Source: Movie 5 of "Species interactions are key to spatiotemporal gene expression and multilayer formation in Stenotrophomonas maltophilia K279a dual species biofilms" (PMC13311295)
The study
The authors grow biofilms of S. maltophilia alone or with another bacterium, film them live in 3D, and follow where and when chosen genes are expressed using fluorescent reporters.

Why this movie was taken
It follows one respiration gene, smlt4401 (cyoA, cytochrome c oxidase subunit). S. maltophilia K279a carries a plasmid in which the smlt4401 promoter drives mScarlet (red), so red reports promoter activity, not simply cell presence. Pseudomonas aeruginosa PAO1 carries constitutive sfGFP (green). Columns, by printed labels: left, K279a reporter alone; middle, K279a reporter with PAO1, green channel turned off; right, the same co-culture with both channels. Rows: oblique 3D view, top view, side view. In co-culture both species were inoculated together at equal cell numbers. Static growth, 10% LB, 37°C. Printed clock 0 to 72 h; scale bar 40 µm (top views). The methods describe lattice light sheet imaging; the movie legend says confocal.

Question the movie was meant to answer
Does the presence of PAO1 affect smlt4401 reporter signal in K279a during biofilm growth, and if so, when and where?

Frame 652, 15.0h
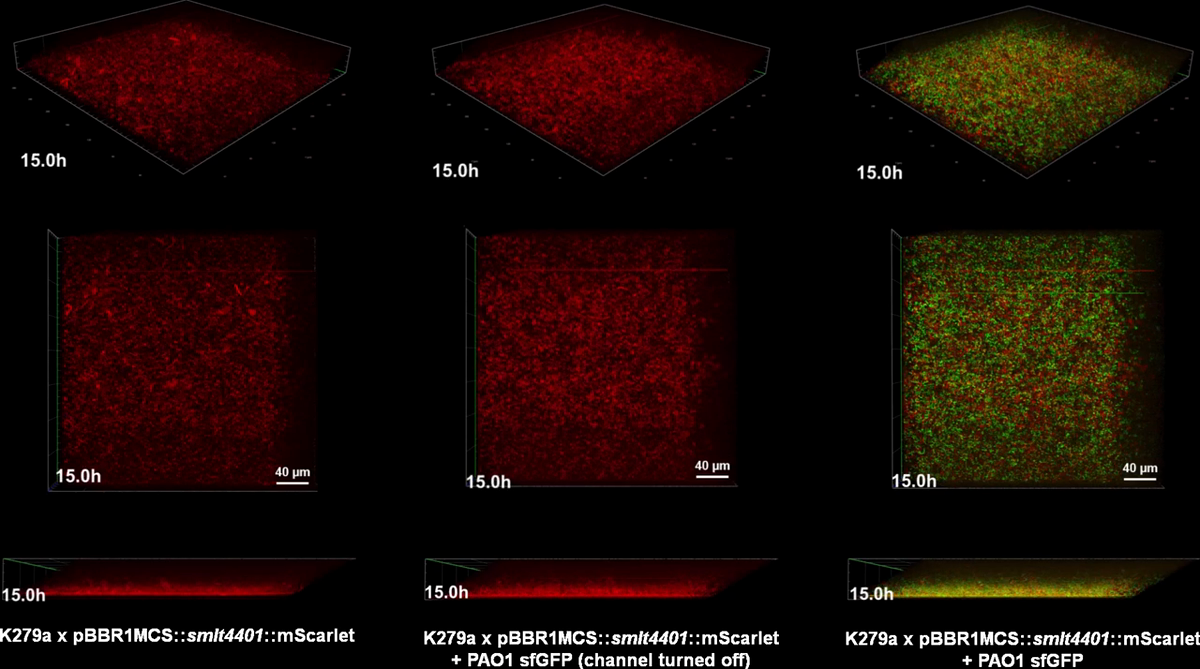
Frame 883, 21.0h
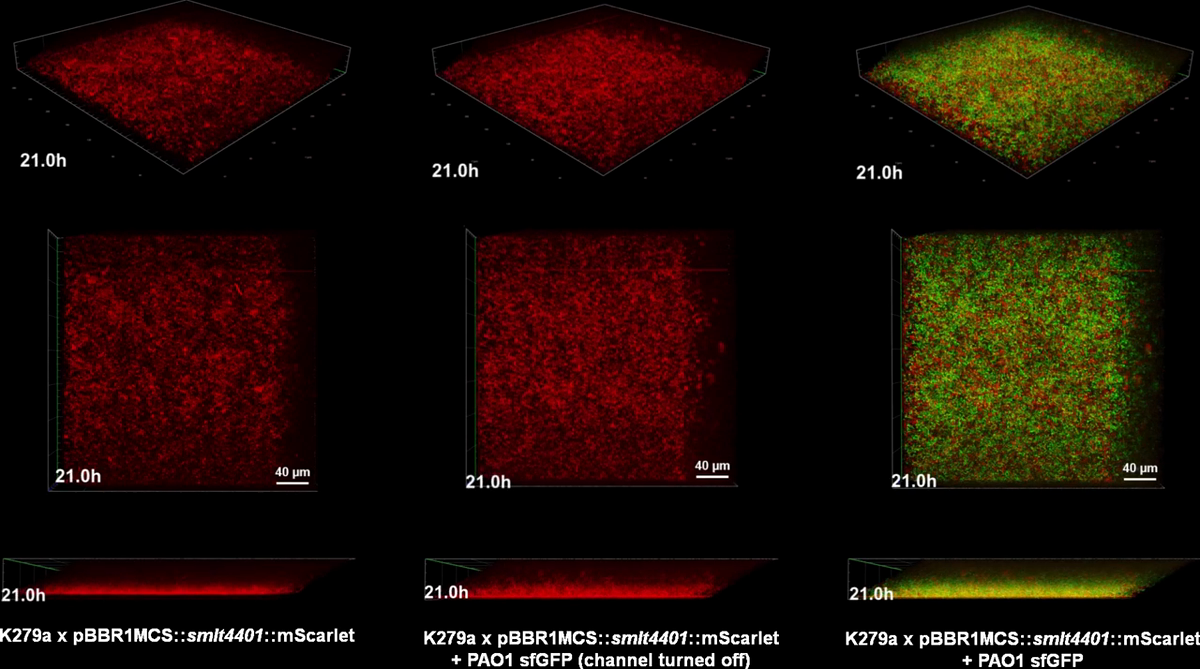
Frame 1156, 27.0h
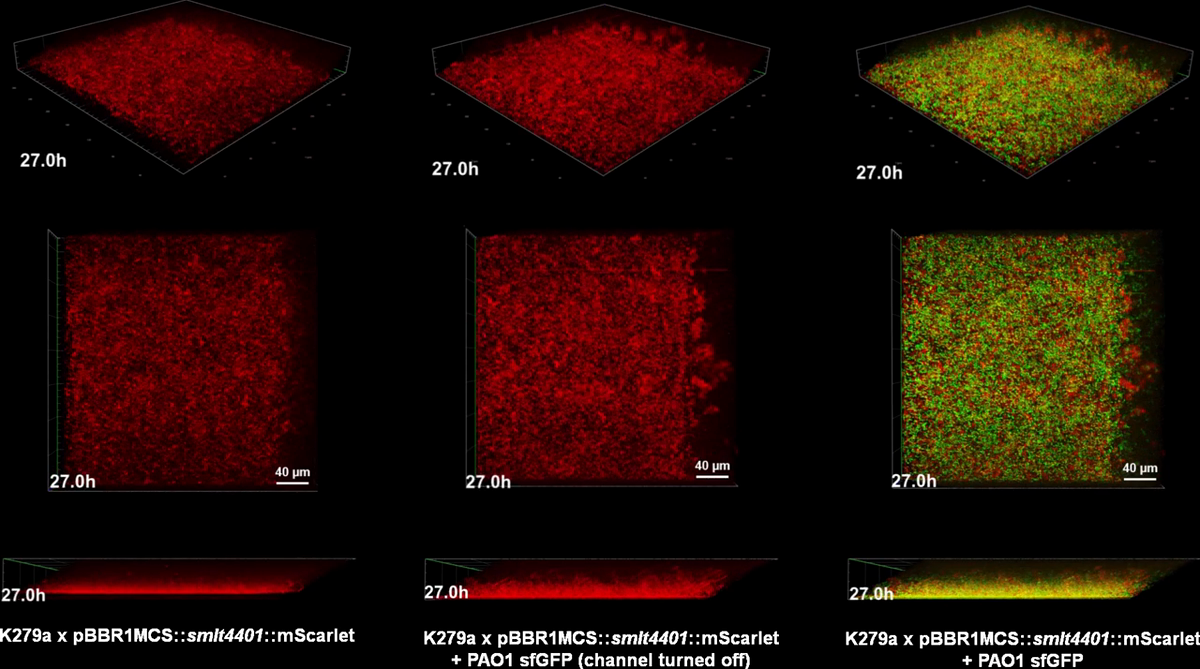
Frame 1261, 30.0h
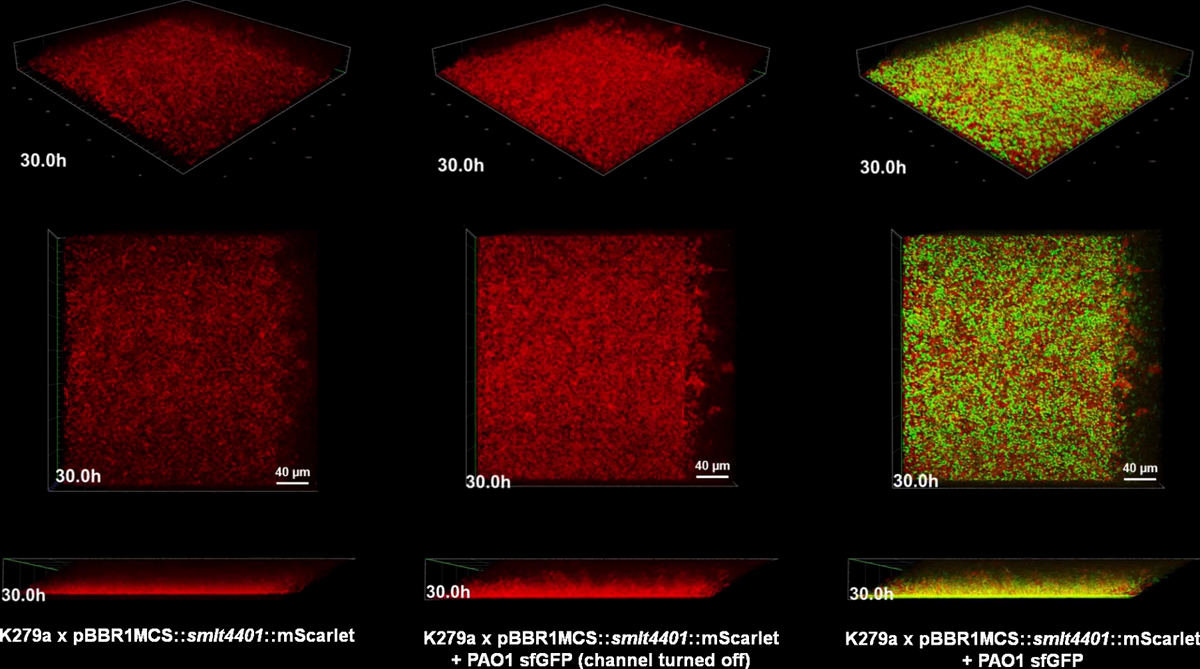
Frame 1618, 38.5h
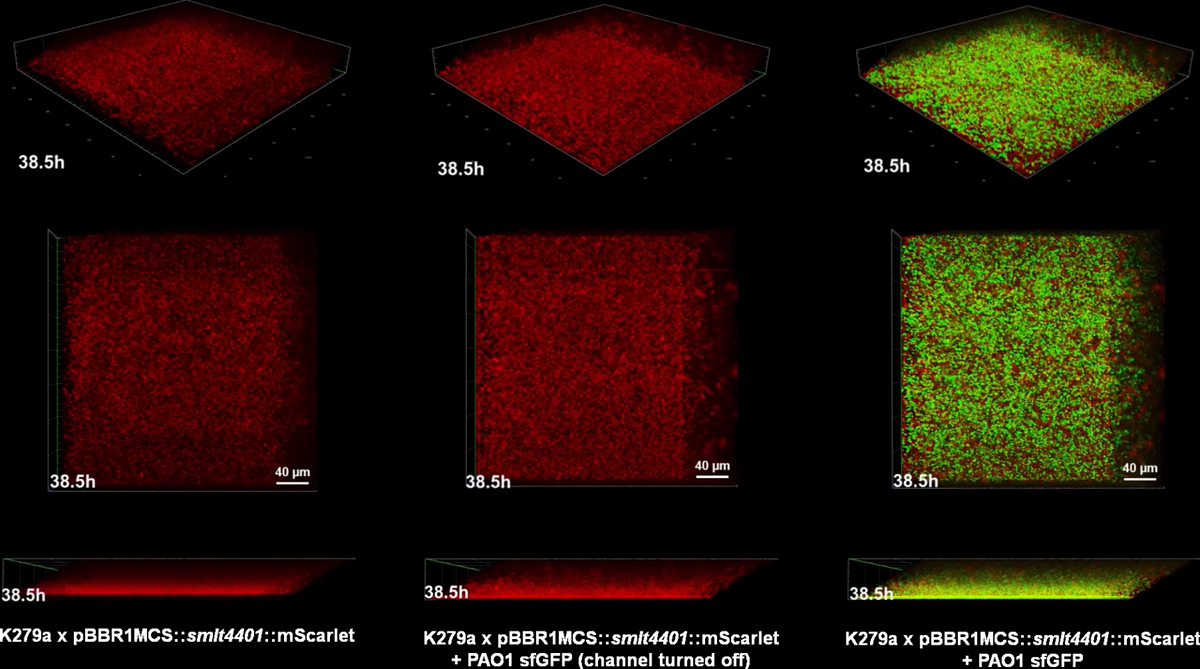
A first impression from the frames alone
Rounded K279a-rich lobes, nearly free of PAO1, form only in co-culture and then fragment. Frames: several rounded reporter-bearing lobes appear by about 24.5 h, enlarge by 26.5-27 h, carry little PAO1 signal and break into smaller clumps after about 30 h. Monoculture stays a low sheet. Inference: species segregation above an intermixed base suggests clonal outgrowth or K279a self-adhesion on a PAO1-built base. Capture of preformed flocs is also possible. Several lobes lie side by side along the margin, so a preferred spacing is worth testing. They may be present across the whole field but hidden in the top view by the base.

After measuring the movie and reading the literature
Stenotrophomonas clumps crown a mixed biofilm with Pseudomonas
In one filmed mixed biofilm, reporter-lit Stenotrophomonas stands up in clumps that become most pronounced at about 24 to 28 hours, while the one film of Stenotrophomonas alone stays almost smooth; this resembles a published clumping response to Pseudomonas, but the movie cannot show the cause.

What cannot be tested comes first. There is one co-culture field and one monoculture field, red reports promoter activity and not cell presence, and nothing here tests PAO1 products, clonality or matrix. Fig. S6, a further smlt4401 dataset by its legend, could not be opened.

When Stenotrophomonas maltophilia K279a grows with Pseudomonas aeruginosa PAO1, reporter-bright clumps stand above the mixed base. They are easiest to see at the right margin because the skewed volume overhangs there, but the side view shows a lobed crest along the whole width and a smooth gradient in monoculture. Contrast exceeds monoculture at 16 of 16 time points from 24.5 to 32 h, with 5-7 clumps above 100 square micrometres against 0-1 at the printed times 24.5-28.5 h. Matching brightness does not remove the difference.

Several measurements narrow the first reader's account. Red clustering does not start at 24 h: 3-6 such clumps are present from 14.5 h, and the contrast ratio rises from 2.1-2.8 to 3.1-3.9. Thus 24-28 h is a coarsening, with masses appearing, shifting or vanishing between half-hour frames while the base does not shift. Later most lobes stay put. PAO1 is not visibly depleted: green is lower inside lobes at 1 of 18 time points, although the test finds a planted 50% loss at 18 of 18; projected green could still hide exclusion. No discrete break-up follows at 30 h; positions and clump numbers persist while contrast fades. Monoculture has one small clump late on.

My preferred reading, at about 40%, is K279a self-aggregation encouraged by PAO1. In the nearest paper opened, PMC12190822, K279a clumps within 15 minutes of P. aeruginosa supernatant through fimbriae and PQS, forms tight clusters in co-culture, and raises aerobic-respiration genes. The link to this movie is inference. In-place growth, chance settling and a reporter effect remain open. No lobes appear in 3 of 3 other movies, but one uses strain sm454 and two end at 24 h.

The paper prints the clumps in Fig. 9A1 at 30 h without comment, while Figs 8 and 11, ending at 20-24 h, place PAO1 above K279a. What is left as new is the setting: late clumps on a submerged mixed biofilm, in one field.

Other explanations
(a) In-place outgrowth, clonal or not (about 20%). For: smaller clumps exist from 14.5 h and lobes later stay anchored. Against: large masses appear, move or vanish between 30-min frames; overhang correlation dips while the base shows no shift. (b) Chance settling of flocs or film fragments unrelated to PAO1 (about 20%). For: abrupt arrival, one field, an isolated clump in monoculture. Against: field-wide crest, and higher contrast at 16 of 16 time points. (c) Reporter effect: same structures present but dim in monoculture, or lobes are only the cells with most cyoA activity (about 15%). For: red is promoter activity, this movie has no constitutive K279a label, and contrast peaks with reporter signal. Against: difference survives brightness matching. (d) Rendering, drift or splice artefact for the lobes themselves (about 5%). Against: zero base shift, and visible in side and oblique views; middle-right agreement, r 0.91-0.93, is the same data so tests rendering only. The edge location IS a viewing effect.

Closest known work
Nearest: PMC12190822 (opened). Same: K279a, clumping in response to P. aeruginosa, fast onset, clusters in co-culture. Differs: PA14, liquid and agar assays to 16-24 h, no static submerged 3D biofilm, no cyoA reporter. Left as new: only the setting, clumps on top of a submerged mixed biofilm at about 24-36 h, in one field. PMC10714729 (opened): K279a + PAO1 at 24-72 h, K279a at the bottom, PAO1 predominantly upper and 93% at 72 h, cyoA cluster up; no apical K279a lobes in the passages read. PMC13311295 (source, opened). PMC4584994, PMC5233685, PMC9927254: abstracts only, no such lobes mentioned.

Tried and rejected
Rejected: edge-specific lobes; discrete break-up after 30 h; strong PAO1 depletion in displayed pixels (1 of 18 time points, planted 50% loss found 18 of 18); brightness as cause of the monoculture difference; base drift; sharp onset at 24 h (clumps above 100 um2 already 3-6 from 14.5 h). Not decisive: blobs above 60 um2, 5.4 against 4.1. First mid-right registration window gave r 0.40 and was discarded. Not tested: preferred lobe spacing (5-7 clumps in a strip about 35 um wide is too few); Fig. S6 image (could not be opened).

